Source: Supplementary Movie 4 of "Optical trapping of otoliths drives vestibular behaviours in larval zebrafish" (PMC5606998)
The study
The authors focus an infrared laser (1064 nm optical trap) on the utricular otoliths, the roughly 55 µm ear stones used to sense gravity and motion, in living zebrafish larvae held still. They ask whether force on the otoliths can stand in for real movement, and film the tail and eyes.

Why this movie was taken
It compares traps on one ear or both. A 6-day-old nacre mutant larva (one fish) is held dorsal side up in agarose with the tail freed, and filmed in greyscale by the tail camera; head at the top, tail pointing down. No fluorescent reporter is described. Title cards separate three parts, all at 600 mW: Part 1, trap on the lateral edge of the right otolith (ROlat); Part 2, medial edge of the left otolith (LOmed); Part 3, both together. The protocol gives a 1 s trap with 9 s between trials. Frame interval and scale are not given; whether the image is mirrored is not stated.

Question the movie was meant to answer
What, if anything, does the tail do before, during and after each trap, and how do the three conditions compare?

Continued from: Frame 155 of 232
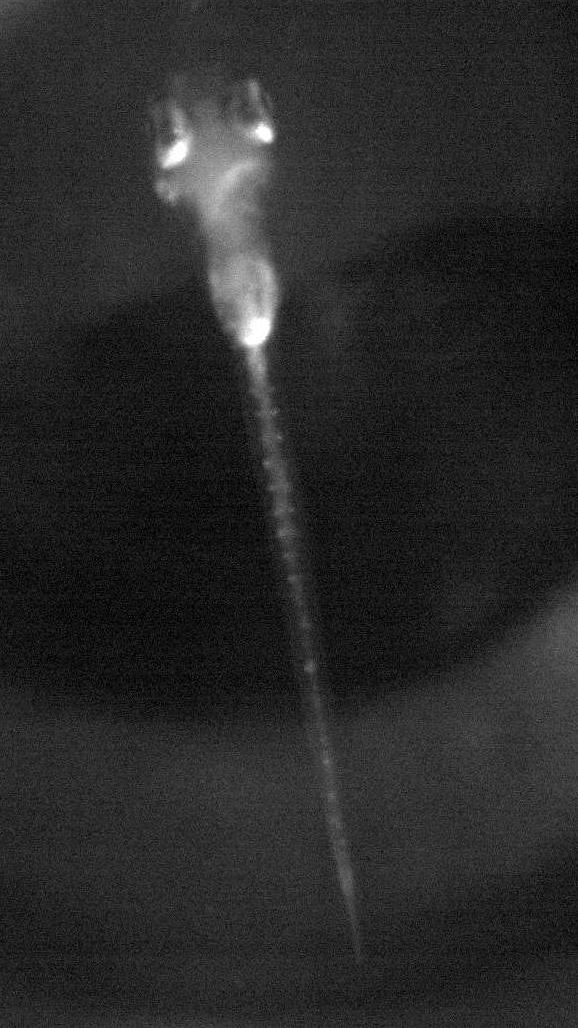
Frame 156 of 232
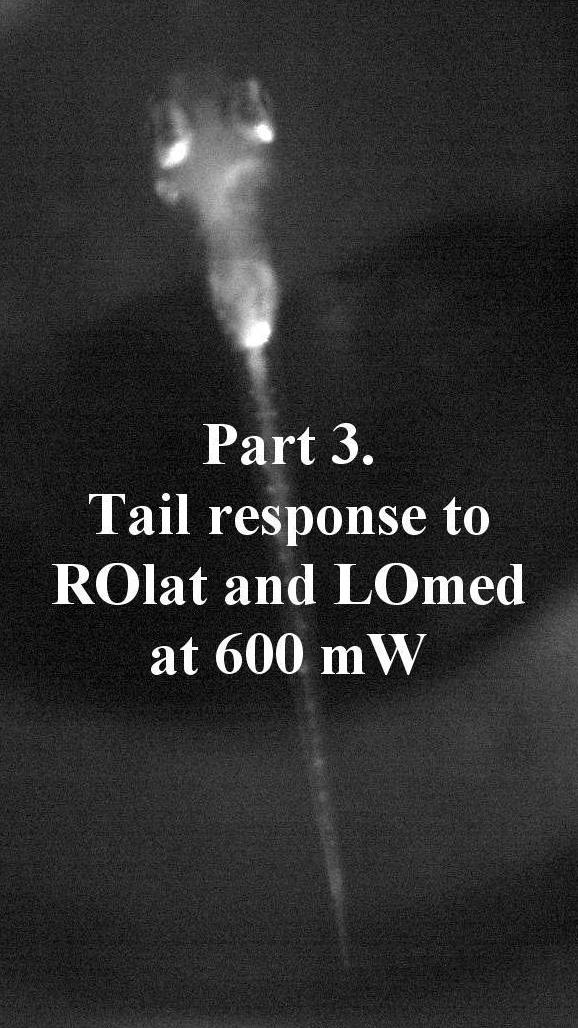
The larva enters Part 3, the test of both ears together, with no trap on. Its tail is almost straight, but across the cut the rear tail and tip lie clearly further to the fish's left than at frame 155, by more than the whole ROlat bend, while the eyes and swim bladder stay nearly in place. This is a different resting posture, not a response, because an unknown time separates the trials and the image is held under the title card.

Resting left-right axial muscle tone probably varies between trials, and the tail may also have finished relaxing from its rightward off-swing after the Part 2 footage ended. Either way, a freed tail can rest at different angles without a trap, so bends must be measured against each trial's own baseline.

If the brain adds the two ears, ROlat excitation and reduced left-ear firing should reinforce each other and bend the tail further left than ROlat alone. A bend matching Part 1 would suggest that LOmed adds little.

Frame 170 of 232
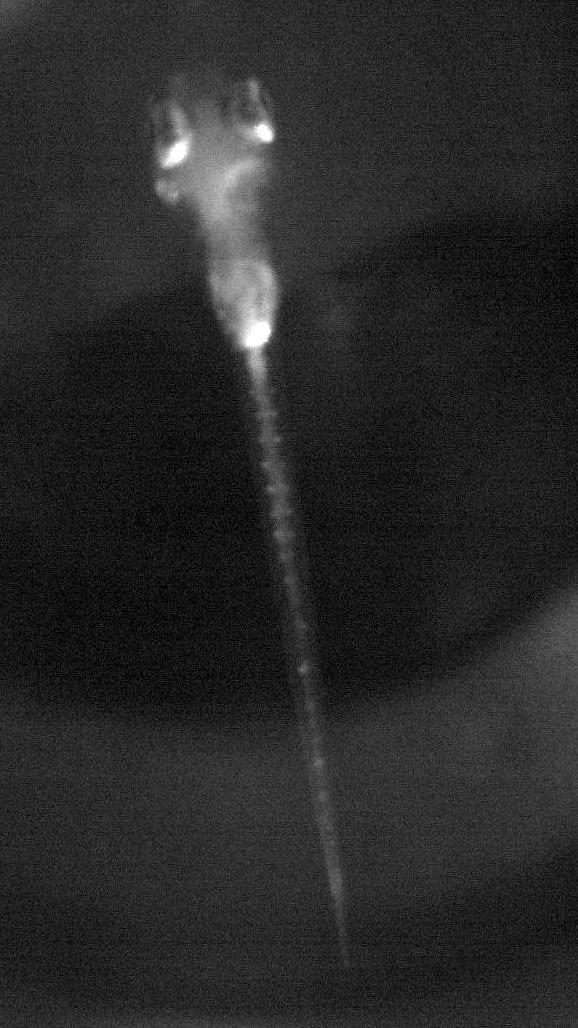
The larva's state has not been sampled over time yet: the title card of Part 3 lies on one held image, and frame 170 is that same image with the text removed. The unchanged tail and head therefore show a resting posture but not a period of rest. No trap marker or infrared glow is present, and the straight tail shows no obvious one-sided muscle shortening.

Whether the slightly leftward posture is stable, or still relaxing from an earlier movement, can only be judged from the live frames that follow. So can the small rhythmic flicks of Part 2, whose absence would mean a calmer motor state than in that trial. Both utricles are probably near their spontaneous firing rates, since neither stone is being pulled.

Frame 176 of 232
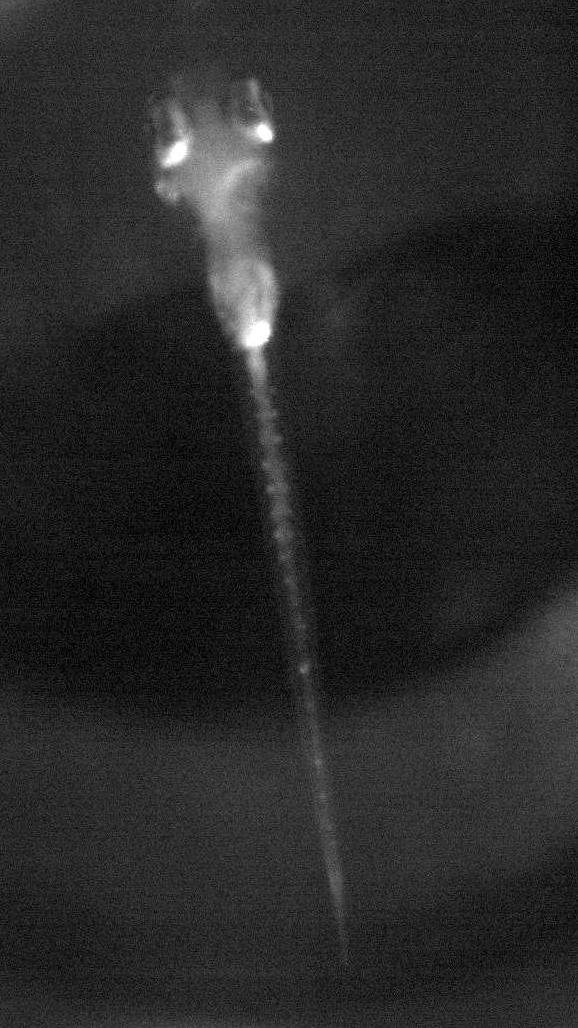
The larva's motor system is at rest, and neither ear has been trapped yet. These are the first live frames of Part 3, and from frame 170 to 176 the tail holds its line from base to tip, with the head and swim bladder fixed and no marker or infrared glow. The repeated flicks and eye jolts of Part 2 are absent, so the larva is calmer than in that trial, as it was in Part 1. There is also no slow build-up of left axial muscle tone before the two-ear stimulus.

The tail's leftward resting posture is therefore steady, at least over this short window, and makes the right reference for Part 3. In both earlier parts the trap began about 21 to 22 frames after the part opened, so it is probably due within a few frames. If vestibular circuits combine the right-ear excitation and reduced left-ear firing I have guessed at, a leftward step should begin after onset and exceed the shallow bend of Part 1. Movement before the trap would instead suggest spontaneous activity.

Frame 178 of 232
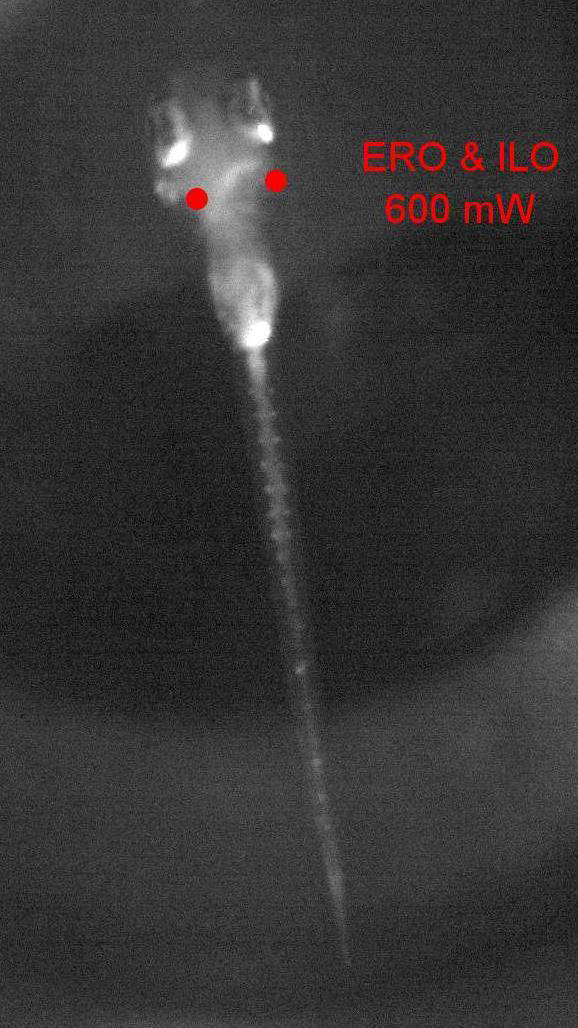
Both ears are now under the trap, and the tail has begun to respond. The two markers, labelled ERO & ILO, appear at frame 178, but the arena's infrared glow already rises partway in frame 177, so the force began slightly before the label. The tail holds its line through frame 177. At frame 178 the mid-tail has moved to the fish's left while the tip stays behind or edges the other way, with the head fixed. The mid-tail shift is far outside the stillness of the preceding frames, and the opposite tip movement does not fit whole-body drift.

Probably left axial muscle has begun to shorten along the mid-tail, and the thin tip, held back by water drag, has not yet followed. The same pattern, smaller, marked the first frame of ROlat, and its mirror image followed release of the left ear. At about 50–60 ms per frame, if the trap lasts 1 s, there is plausibly time for the signal to cross the hindbrain and spinal cord.

The larger first step cannot yet be read as a faster reflex, because this trap had a head start. The next frames must show the tip following left.

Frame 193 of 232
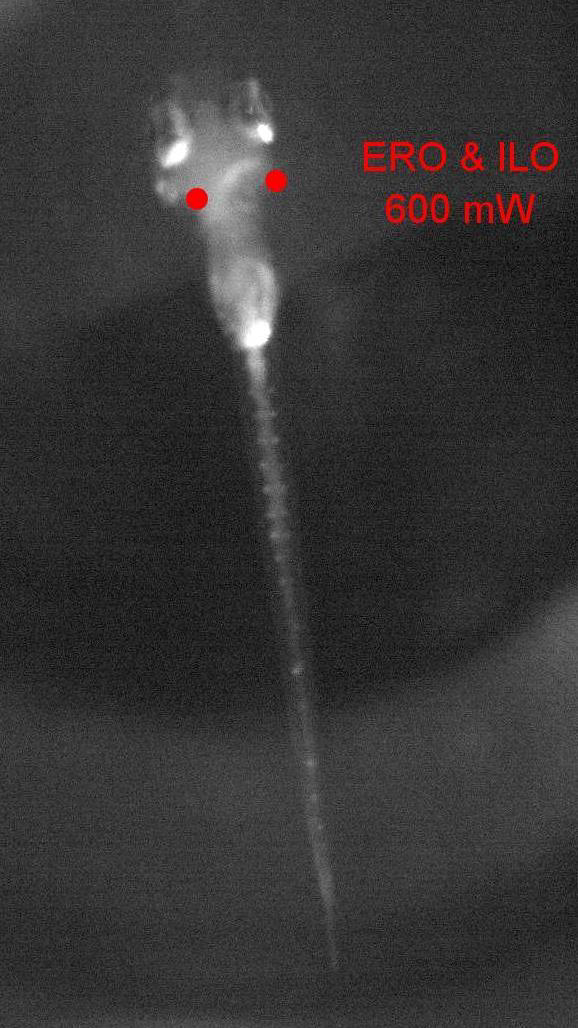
The larva answers the two-ear trap with a clear tail bend to the fish's left, held while the force lasts. The rear tail follows at frame 179 and most of the bend is reached by frames 180–181, within about 0.2 s of onset if the trap lasts 1 s, and then stays nearly constant to frame 193 while the infrared glow is still on. Displacement grows toward the tip, the head stays fixed and no swim beats appear.

The held bend is about 1°, against about 0.6° for ROlat, so it is roughly 1.7 times larger when each is measured from its own baseline. LOmed alone held no clear bend. That is what a subthreshold left-ear input would do if it added to right-ear excitation in the hindbrain: left motor neurons would receive more sustained drive than from either ear alone. A different starting posture and a calmer motor state could also contribute, and single trials cannot separate these.

A roll with the right side down drives slow axial muscle on the raised, left side in other work (PMC10006170), the direction seen here. Two traps also deliver more total heat; a companion movie in which a 600 mW trap on the otolith centre gave no tail step makes heat a weaker explanation.

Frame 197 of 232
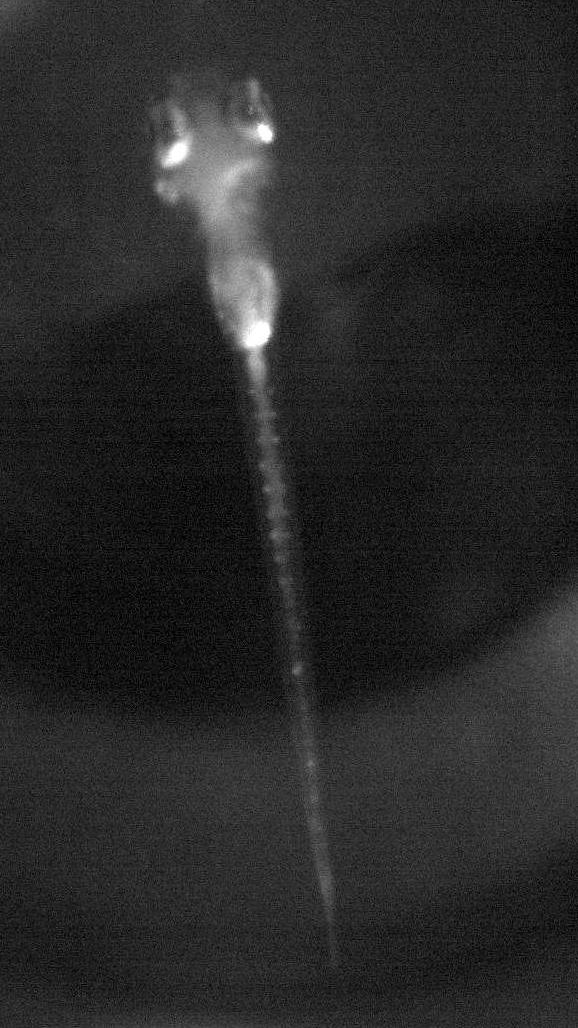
The larva holds its leftward bend because the two-ear trap is still acting for most of this interval. The markers disappear after frame 193, but the arena's infrared glow stays on through frame 196 and is gone only at frame 197. The tail keeps its bend through all of these frames, so the steady line at 194–196 belongs to the stimulus period and shows no outlasting of the force.

At frame 197 the stones have only just been freed, and the tail has not yet moved, rebounded or beaten. That one-frame delay is expected while the stones recoil and the change in afferent firing reaches axial muscle. The first movement in Part 2 also came about a frame after release and was large and to the fish's right, whereas in Part 1 the tail simply relaxed slowly. If releasing the left ear drives right axial muscle, a quick rightward swing should now appear; if only right-ear excitation matters, the return should be slow.

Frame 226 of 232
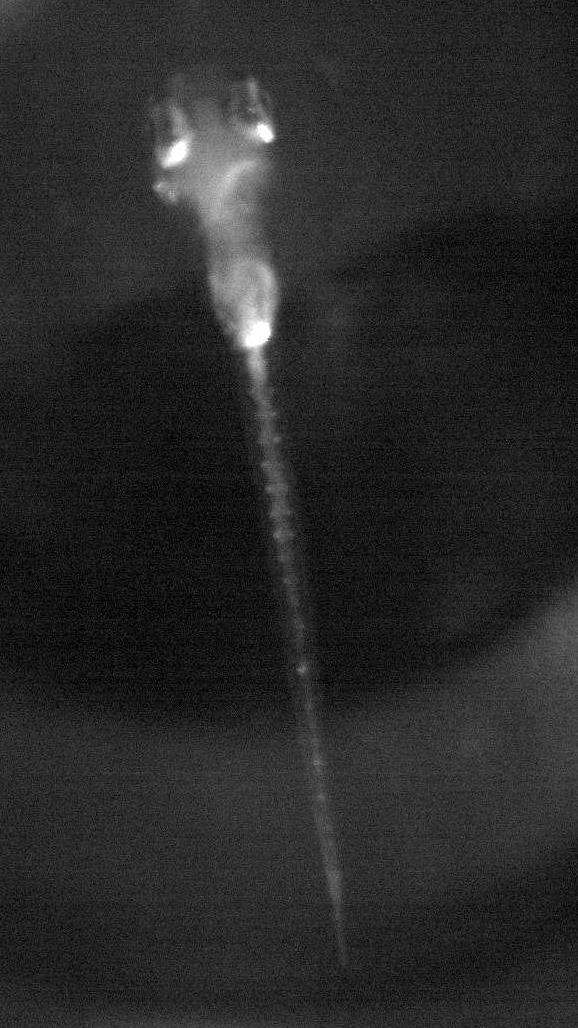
The larva's tail snaps out of its two-ear bend as soon as the stones are released. Within two frames of release, at 198–199 and about 0.1 s if the trap lasted 1 s, it swings to the fish's right and slightly past its pre-trap line. It then sinks back to the left, reaching about 40% of the former bend by frame 208, and creeps toward baseline until frame 226. The movement is largest toward the tip while the head stays fixed; no swim bout follows.

This combines features of the two single-ear trials. The fast rightward swing matches the off-response to LOmed, whereas after ROlat the tail only relaxed slowly. The leftward bend left behind and its gradual decay resemble the recovery from ROlat. Probably, release of the left ear gives a brief rebound excitation that drives right axial muscle, superimposed on slowly falling left tone from the right ear. Tail recoil helps the return but cannot easily carry the tail past baseline and then back into a leftward bend.

The quick onset, steady hold and quick offset tie the bend firmly to the trap. That the off-swing occurred both times the left medial trap was released, and not after ROlat alone, makes a chance twitch in Part 2 less likely.

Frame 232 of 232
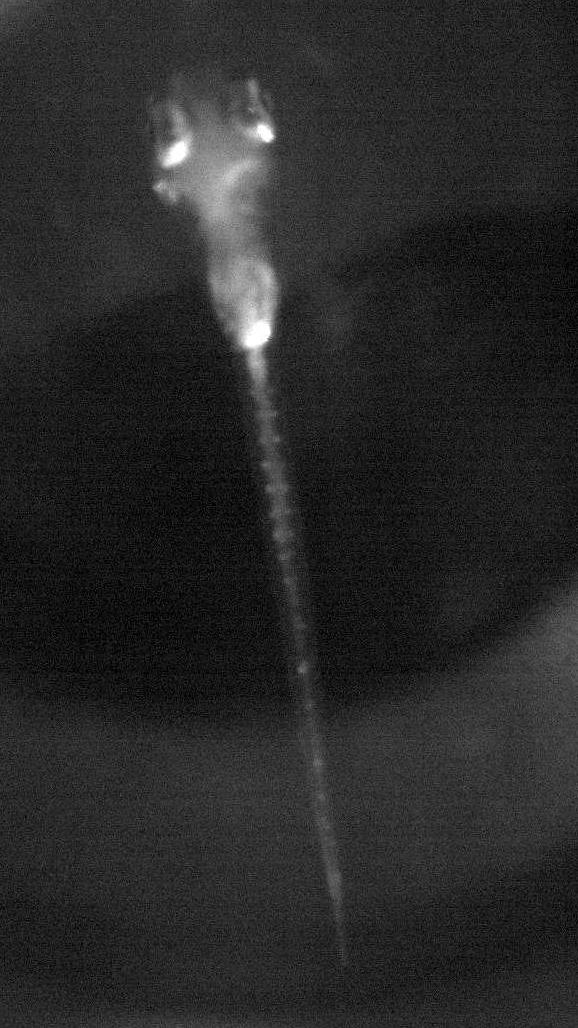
The larva's motor system is quiet to the end of the recording: from frame 226 to 232 the tail only creeps a trace further toward its pre-trap line, with no swim beat or renewed bend. If the trap lasted 1 s, it has been off for nearly 2 s. About 15% of the bend remains, so left-right axial muscle tone is probably close to, but not exactly at, its starting balance.

Across the three parts, ROlat gave a small bend to the fish's left, held during the trap and relaxing slowly. LOmed held no clear bend but gave a large, brief swing to the right on release. Both together gave a held leftward bend about 1.7 times that of ROlat, ended by a quick rightward swing. This fits graded postural drive combined across the ears, with right-ear excitation setting the held bend and left-ear release driving the off-response, rather than escape or sustained swimming. Each condition is one trial, and Part 2 also contained spontaneous rhythmic flicks, so repeated trials would be needed to measure how the ears add.

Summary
Each utricular otolith rests on hair cells. Shear of the stone alters afferent firing, which reaches spinal motor circuits and tail muscle through the hindbrain. Here the head stayed fixed, so a trap-timed bend points to force on the stone. The arena's infrared glow shows when the laser was really on: frames 23–40, 100–115 and 177–196. In Parts 1 and 3 it outlasted the markers by two to three frames. Times below assume each trap lasted 1 s, about 50–60 ms per frame.

During ROlat the tail began moving to the fish's left within a frame, reached about 0.6° by frames 26–30 and held. It relaxed slowly from frame 41, halfway by about frame 53. During LOmed no bend was held, but on release the tail swung right by about 1.5°, fully by frames 117–118, then sank back. With both traps it bent left by about 1° by frame 181 and held. On release it swung right, slightly past its pre-trap line by frame 199, then re-bent partway left and decayed. No escape or swim bout appeared. The held bends fit graded postural tone: in other work, rolling one ear down drives slow axial muscle on the raised side and bends the body that way (PMC10006170).

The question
The movie answers this for single trials. Before the trap the tail was still in Parts 1 and 3 (frames 16–22, 170–176), but Part 2 already had small flicks (98–99); the title cards are held images and show no baseline. During the trap, ROlat gave a small held leftward bend, LOmed none, and both together a leftward bend about 1.7 times that of ROlat. After release, ROlat gave only slow relaxation, LOmed a large rightward off-response, the largest tail movement in the movie, and both together a fast rightward swing followed by a slowly fading leftward bend. The held bend therefore follows right-ear lateral force and is larger with both ears. The fast off-swing appears only when the left medial trap is released. A different resting angle in Part 3 and one trial per condition leave the rule of summation unproven. A companion movie, where a 600 mW trap on the otolith centre gave no tail step, makes general heating less likely.

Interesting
1. Left-ear release drove a movement that the trap itself did not. It went far past the pre-trap line, so it is not recoil of a hidden bend. Probably suppressed left afferents rebounded as the stone sprang back. I am fairly confident of the off-response and less so of its cause. Recording left afferents or tangential-nucleus neurons while varying trap length would test it.

2. LOmed held no bend alone, yet both traps together held a larger bend than ROlat. This could be a subthreshold input added centrally, or trial-to-trial change in gain. Confidence is moderate. Many interleaved trials at several powers would separate these.

3. In Part 2 the tail flicked every six to eight frames, with small jolts of the eyes, before, during and after the trap (for example 98, 106, 114, 129, 148). The rhythm was absent in Parts 1 and 3, so it is probably spontaneous, perhaps breathing or jaw movement or weak motor activity. I am confident of the rhythm but not of its source. Filming the jaw and gill covers alongside the tail would help.

4. At trap onset in Parts 1 and 3 and at release in Part 2, the front and middle of the tail moved before the tip (frames 23, 178, 116). Muscle nearer the trunk may start the bend while water drag delays the tip. Confidence is moderate; faster filming with muscle calcium imaging would test it.

